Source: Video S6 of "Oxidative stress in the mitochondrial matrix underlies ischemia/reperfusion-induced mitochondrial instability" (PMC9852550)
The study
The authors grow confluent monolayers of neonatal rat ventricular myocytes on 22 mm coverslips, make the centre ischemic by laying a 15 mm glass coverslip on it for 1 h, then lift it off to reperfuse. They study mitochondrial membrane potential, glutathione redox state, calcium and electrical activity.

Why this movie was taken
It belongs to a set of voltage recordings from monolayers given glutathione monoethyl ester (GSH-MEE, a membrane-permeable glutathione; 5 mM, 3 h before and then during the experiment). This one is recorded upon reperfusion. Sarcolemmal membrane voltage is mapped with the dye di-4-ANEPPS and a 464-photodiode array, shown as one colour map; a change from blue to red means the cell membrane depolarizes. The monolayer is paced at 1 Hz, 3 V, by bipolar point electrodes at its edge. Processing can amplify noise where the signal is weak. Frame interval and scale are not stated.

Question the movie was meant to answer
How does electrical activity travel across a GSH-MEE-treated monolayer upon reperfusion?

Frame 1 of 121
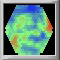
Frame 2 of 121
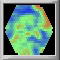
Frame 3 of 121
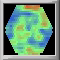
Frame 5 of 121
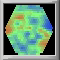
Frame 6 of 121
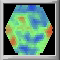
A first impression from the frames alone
Two same-direction waves share one loop, and the loop takes about twice the cycle of a small right-flank circuit. Frames show two depolarizing waves on nearly opposite margins, both counterclockwise, from the first to the last mapped frame. Neither is lost and no paced beat appears between them. A full turn is about 10.5-11 frames and the right-flank sequence (right corner, upper right rim, inner flank, lower right rim, right corner) repeats about every 5.2-5.5 frames. Established knowledge: one wave on an obstacle is the simplest anatomical reentry, and a pair needs a wavelength below half the path. Inference: the pair may be successive waves shed by one small border-zone rotor instead of two independent waves. That changes what keeps the arrhythmia alive and where to stop it. A caveat is that a border source should also send activity clockwise along the lower margin, and none is evident, perhaps because the arriving rim wave leaves those cells refractory.

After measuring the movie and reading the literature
A small border source feeds two circling waves
In one heart-cell sheet recovering from local ischemia, two electrical waves seem to chase each other round the silent centre, but their timing suggests that a small source on the right border sends out both, and that each ends at the lower right instead of starting another lap.

Cause is untested here: nobody cut or blocked the tissue, and the small circuit on the right flank is only partly resolved. What follows is one monolayer, about 22 beats, read from a colour map.

After the coverslip is lifted, the centre stays silent and the rim is active. The first reader saw two waves chasing each other counterclockwise and suspected a flank source. The two waves are real: one period, 5.33 frames, at 18 of 18 rim sites, and a phase that winds exactly twice round the ring in 3 of 3 thirds. In 2 of 2 control movies paced waves start at the bottom, split and meet at the top. Control pacing every 30 frames suggests about 178 ms per beat here, if frame rates match.

The reader's factor of two proves nothing, because two locked waves on a ring must give a lap of two periods. The useful question is whether a wave that comes round starts the next lap. The timing says probably not. Over 20 beats the rim falls behind the flank by 0.4 frame at the upper right, 0.7 at the left and 1.2 just before the lower right. Past that point the added lag is 0.06 frame. Single diodes show the same step. At the same place conduction stops on the outer rim and runs clockwise just inside. Flank activity heads down to it in 20 of 20 beats, and the bottom wave approaches from the other side in 20 of 20. So the clockwise outflow that the reader missed exists, but is short. Each wave appears to last about 1.75 source cycles and then meet it. The meeting itself is inferred.

True double-wave reentry remains possible if tissue at the seam absorbed each delay almost exactly; I give it 0.15. A flank driver gets 0.75. Whether it is a rotor is even odds: 80 of 132 usable loops round the flank wind once in the rim's sense, 52 wind zero, none winds the other way, and one loop gave zero in 13 of 13 windows. A focus beside a line of block would also fit. Some weak inner-pocket diodes drift on their own.

The paper says only 'wavelets and reentry', and neither Fig. 8 nor Fig. 4 shows this recording. The nearest case opened is human double-wave reentry; border micro-reentry is also known. What is new is one experimental example in which the first imitates the second's output. Cutting the left rim would decide: a flank driver should keep firing.

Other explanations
1. True double-wave reentry, each wave completing the ring and re-exciting the right flank. For: two-turn winding, even spacing, one rhythm. Against: about 1 frame of accumulated delay is not passed on across 300 deg and conduction reverses there. It survives only if the lower-right tissue absorbed each extra delay almost exactly; this cannot be excluded without a cut. Probability 0.15.
2. Focal source on the flank beside a line of block (a version of the driven-rim explanation). For: 52 of 132 usable loops wind zero, and near half-cycle jumps occur. Against: 80 of 132 wind once, none the other way. Probability about 0.25.
3. Flank loop and obstacle loop of equal standing, locked together. Needs the rim wave to influence the flank; no influence is seen across the seam. Probability 0.09.
4. Artefact, noise or aliasing. Against: same phase map in 3 of 3 thirds, same processing gives ordinary paced waves in 2 of 2 controls, and aliasing would need a rhythm above half the frame rate. Probability 0.01.

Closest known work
Nearest, PMC8226329 (opened): double-wave reentry in one human atrium, two waves on opposite sides of one circuit, each lap twice the apparent cycle, alternating 210/225 ms. Same: the look and the factor of two. Differs: its waves are taken to complete the circuit and are unevenly spaced; here they are even and appear to end at a seam. That paper notes that the picture can be viewed as a focus with half the loop time.
PMC3174161 (opened): border-zone spirals and mini-reentries spreading to better coupled tissue, a model building on rat monolayers. Same: border source. Differs: microscopic scale, no ring with two waves.
PMC6219578 (opened): simulated micro-reentry in infarct tissue as a pacemaker.
PMC8007783 (opened): simulated micro-reentry competing with surrounding waves; collisions depend on relative rate.
PMC11165273 and PMC6319787: abstracts only.
The authors' earlier monolayer paper (reference 11) was not found and is unchecked. Left as new: in one reperfused monolayer, a two-wave rim pattern that imitates double-wave reentry but whose timing points to a border source and a seam.

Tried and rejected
Correlating phase residuals to find the leading site: all rim sectors share fluctuations at lags of -1 to 1 frame, probably slow rate change or frame timing; uninformative. Interpolated circular loops overstated the certainty of the flank singularity; diode loops gave a mixed answer, so the rotor was reduced to 0.5. Singularities inside the core were discarded as noise: same-sign winding in all thirds in 2-4% of core loops against 25-50% of flank loops. The near-2 ratio was rejected as evidence because winding two forces it.

